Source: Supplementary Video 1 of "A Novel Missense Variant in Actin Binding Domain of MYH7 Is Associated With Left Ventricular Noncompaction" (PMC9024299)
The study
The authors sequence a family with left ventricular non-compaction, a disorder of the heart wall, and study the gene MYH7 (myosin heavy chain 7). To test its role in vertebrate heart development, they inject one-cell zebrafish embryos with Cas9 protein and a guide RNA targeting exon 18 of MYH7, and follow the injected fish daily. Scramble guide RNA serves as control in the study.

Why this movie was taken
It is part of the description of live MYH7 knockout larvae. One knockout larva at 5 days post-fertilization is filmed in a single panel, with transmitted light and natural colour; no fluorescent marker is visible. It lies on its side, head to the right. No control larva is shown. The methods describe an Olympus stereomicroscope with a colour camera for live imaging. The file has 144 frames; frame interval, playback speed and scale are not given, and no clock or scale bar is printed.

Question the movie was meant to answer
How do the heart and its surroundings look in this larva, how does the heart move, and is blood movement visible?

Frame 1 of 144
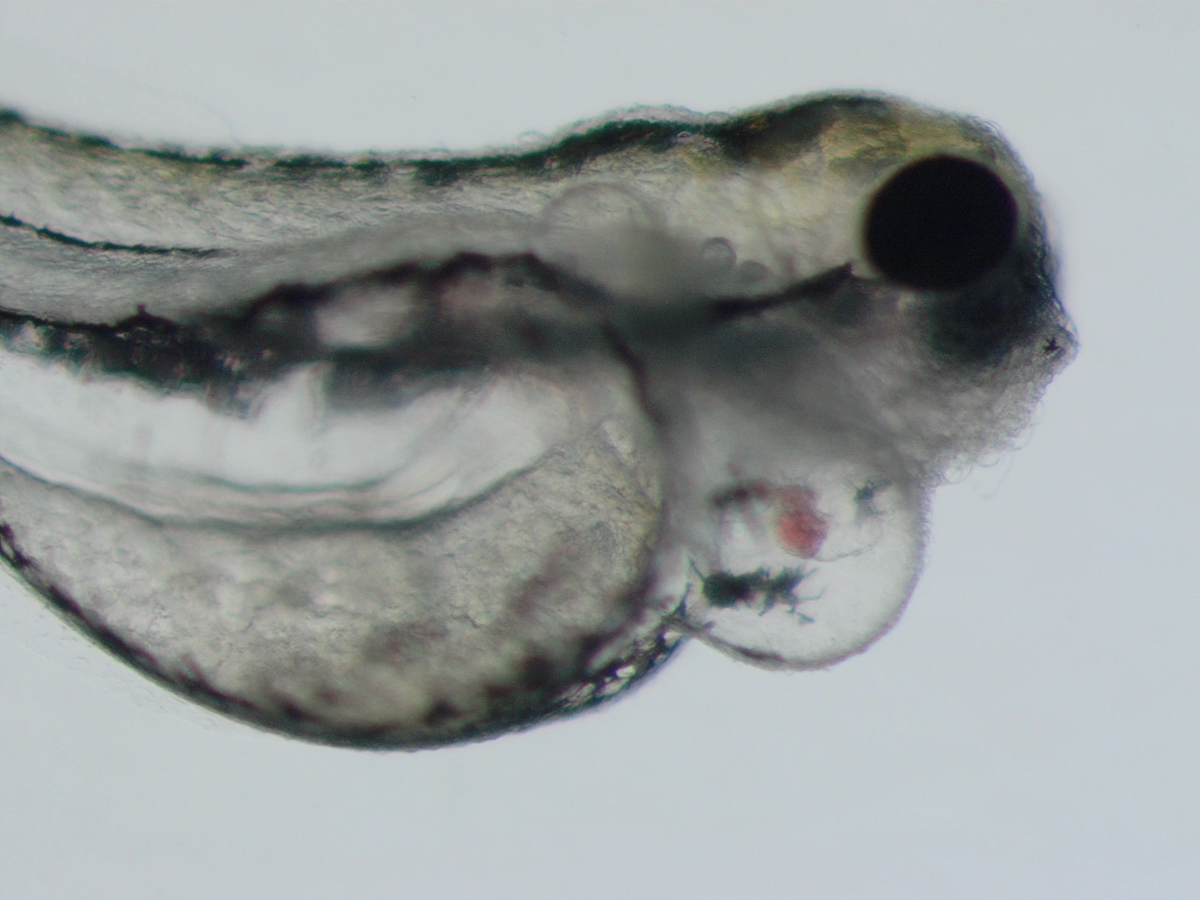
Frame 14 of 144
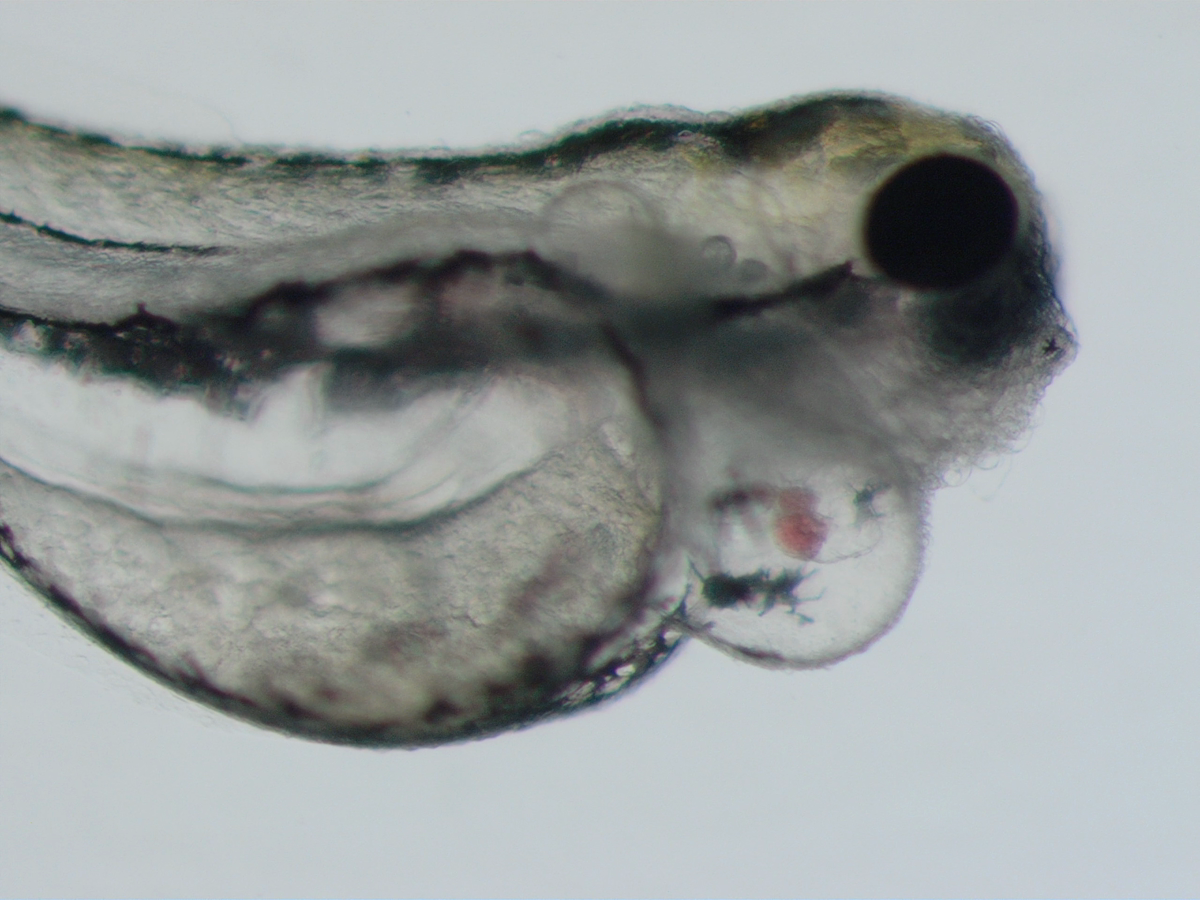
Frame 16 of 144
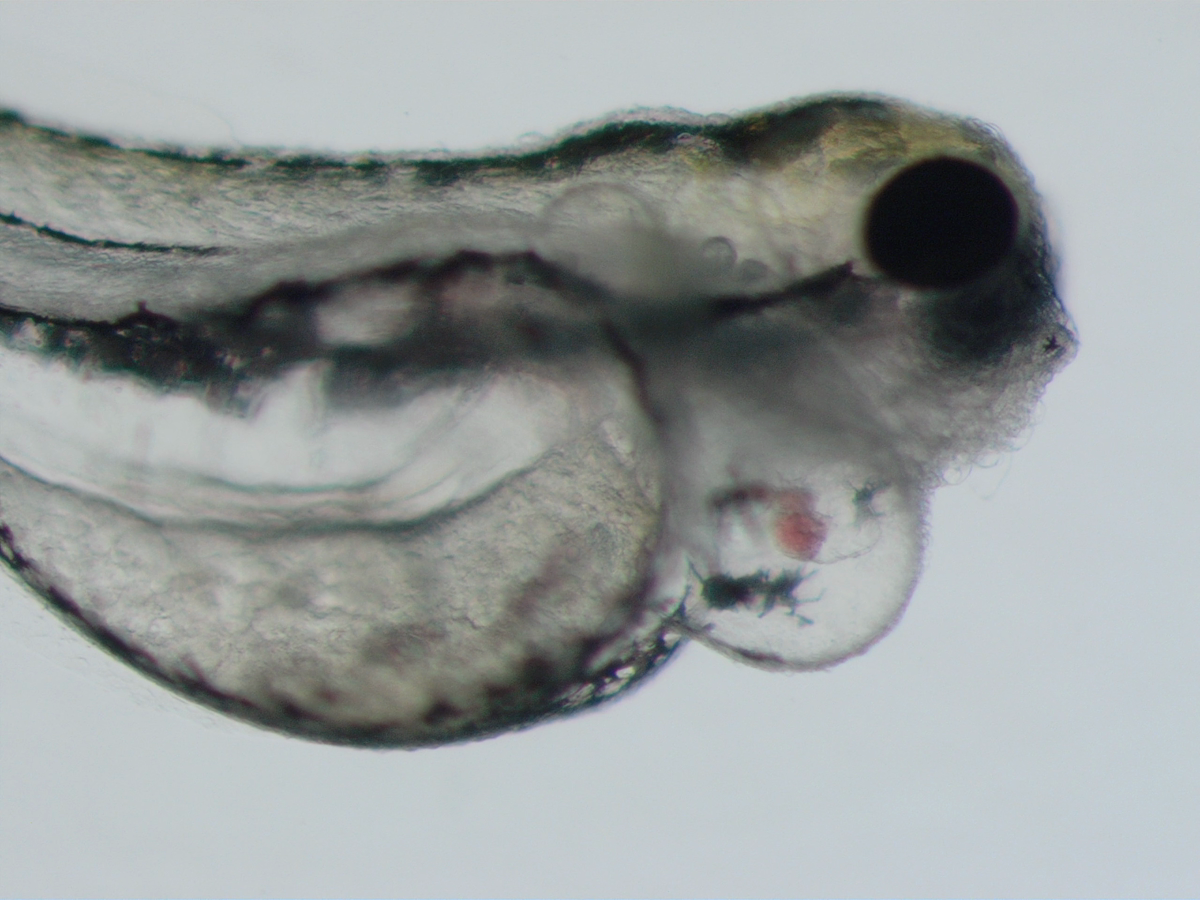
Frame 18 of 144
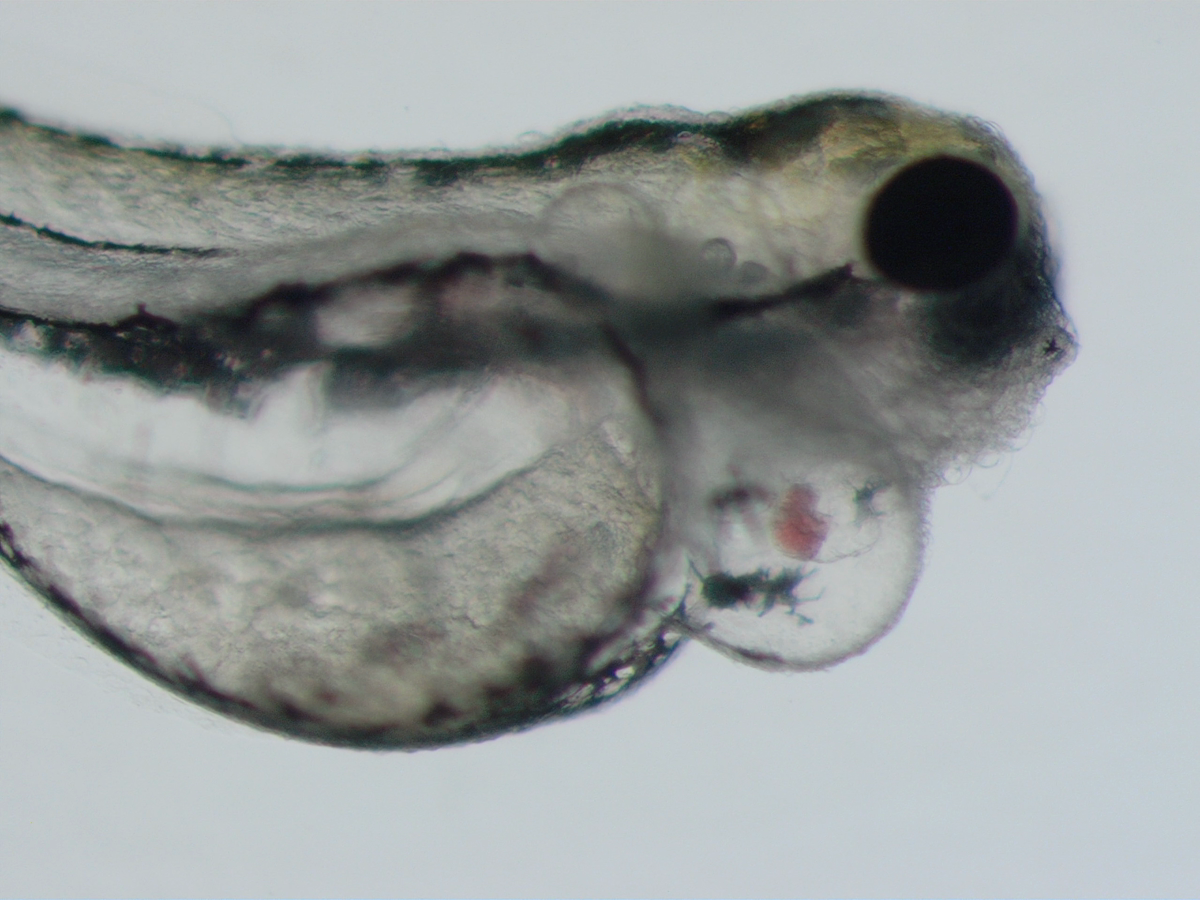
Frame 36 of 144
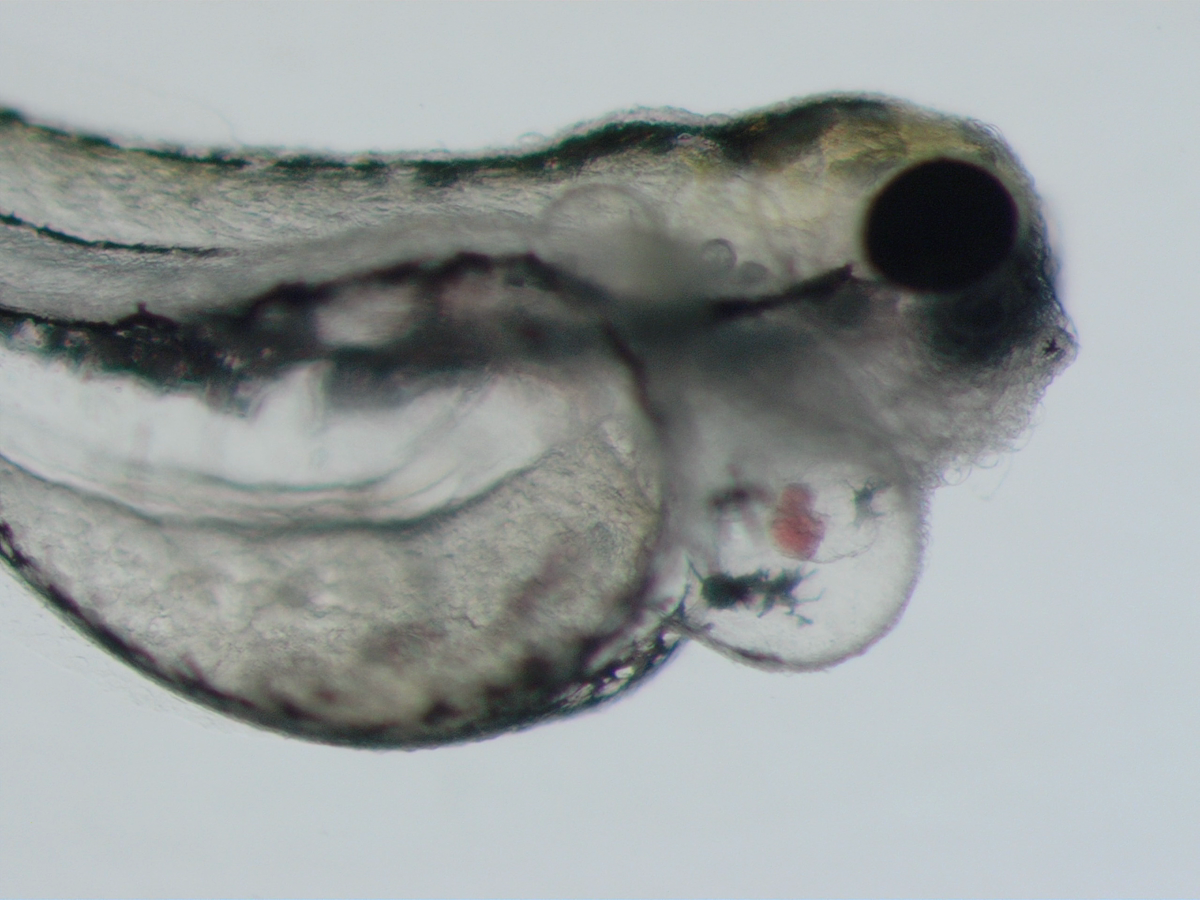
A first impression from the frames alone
One cardiac segment cycles strongly while the adjoining blood-filled chamber barely changes. Seen: the red-cell bridge and upper pool fill and clear on every beat (24 breaks by the notes' count). The haemoglobin signal of the dense lower pool swings by only about a tenth, and the pool returns to nearly the same form. Established: atrium and ventricle rely largely on different myosins (amhc versus ventricular heavy chains), so losing a ventricular myosin can leave the atrium beating against a weak ventricle. Inference: the yolk-side segment is an atrium that still squeezes and the lower pool lies in a weakly contracting ventricle. This would make the defect chamber-selective, which overall oedema or toxicity would not easily predict. Chamber identity is not proven, and immobile clotted cells in the lower pool would look similar.

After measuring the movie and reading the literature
Blood appears to slosh at the heart inlet
In one edited fish larva, red blood moves from a narrow inlet into the heart and seems to spread back again on every beat, so the inlet looks far more active than the big blood pool beside it although similar amounts of blood change in both.

This is one larva with no control movie and no chamber marker, so neither the cause nor the name of either chamber can be tested.

The first reader's observation is real. The blood bridge breaks 24 times in 144 frames, and in 23 of 23 complete beats both the bridge and the upper pool change by a larger fraction than the lower pool: medians 54%, 21% and 8%. Edges outside the heart move 0.2 px or less at the beat, against 2-3 px for the pool edges.

The inference does not follow. A percentage depends on how much blood already sits in a region. In summed red signal the lower pool changes about as much as the bridge or the upper pool: more than the bridge in 18 of 23 beats and more than the upper pool in 17 of 23, with bootstrap ranges that include equality. It changes less than vein and bridge together in 18 of 23. So it is neither idle nor clearly the most active.

Inlet and pools exchange blood. They run in antiphase in 23 of 23 beats, and at 24 of 24 breaks the inlet loses signal as the pools gain it; this holds after removing the pool's own movement. The sum of all four regions stays within 2.3% over the averaged beat. Steady through-flow could also give a constant sum, so direction was tested. Emptying of the bridge travels toward the heart. Refilling appears first near the heart and then later at each step toward the vein, phase 0.42 to 0.75. That favours blood washing back, though the signal is weak at the vein end and the order is irregular nearest the pool. I put to-and-fro movement at about 65%.

Evidence for the first reading remains. The lower core swings by only 7%, and in Video 2, another knockout larva, the bright chamber moves less than the inflow side, 4-6% against 12-15%, in a noisy recording. Against it, upper and lower pools rise together, and a clear compartment on the head side could be the ventricle instead. Trapped cells in the core are possible; the texture test cannot decide, since the moving bridge scores as high.

The paper reports faulty contraction and blood flow for this movie, a 'nearly unified heart', and reduced ventricular contraction for tubular hearts, but plots none of it. Ventricle-limited sarcomere defects with reduced shortening are published for vmhcl mutants, and reversing flow in younger hearts is known. What is left is a beat-by-beat description of one larva.

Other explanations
These are not mutually exclusive.
1. Through-flow with matched inflow and ejection: about 30%. For: forward red band on each beat; constant sum does not exclude it. Against: backward refill order; little red signal in the clear space ahead. Outflow could lie out of focus or under pigment.
2. As first read, upper pool = atrium, lower = weak ventricle: about 20%. For: fractional difference in 23 of 23 beats; known myosin biology (PMC8783688); Video 2 hint; core swing only 7%. Against: similar absolute exchange; upper and lower rise together (r 0.61; 0.43-0.71 by border) rather than alternating; identity unproven.
3. Two lobes of one chamber: about 35%. For: joint filling, paper's 'nearly unified heart'. Against: visible waist; upper right part peaks only slightly apart from the lower, and 6 frames per beat cannot resolve a short delay.
4. Trapped or clotted cells in the lower core: about 30%. For: texture correlation 0.91 after about 96 frames. Against as a test: the visibly moving bridge scores 0.90; rims swing 27-59%.
5. Drift or camera artefact: under 3%. Control edges still, result unchanged after pool-locking.

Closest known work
Nearest opened: PMC8783688. Zebrafish vmhcl mutants: edema from 3 dpf, enlarged chambers, reduced fractional shortening, sarcomere defects only in the ventricle; it also cites haf (vmhc, reduced ventricular contraction) and wea (amhc, lost atrial contractility). Same: ventricular myosin loss expected to spare the atrium. Differs: stable mutant; no inlet-pool blood exchange in the passages read.
PMC2773122 (opened): reversing flow between atrium and ventricle is normal at 2-3 days before valves form. Same: reversing flow in the heart. Differs: earlier stage, at the atrioventricular canal.
PMC9024299 (source, opened).
PMC1802756 (lead for haf): tried, not available. PMC5959901: only the search opening seen.
Left as new: only the beat-by-beat blood exchange at the inlet in one 5-dpf edited larva.

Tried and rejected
Fractional swing as a measure of contraction: rejected, it depends on resident blood. 'Lower pool has the largest absolute swing': withdrawn after per-beat counts and bootstrap. Constant sum as proof of sloshing: insufficient alone, so the direction test was added. Texture persistence as a clot test: inconclusive. Beat-frequency map of the whole frame: not validated for vessel flow, so no claim about body circulation. Upper-pool width: not separable from the bridge. First Video 2 width map spoiled by drift, redone. A plotting step failed through an indexing error, rerun in a check.

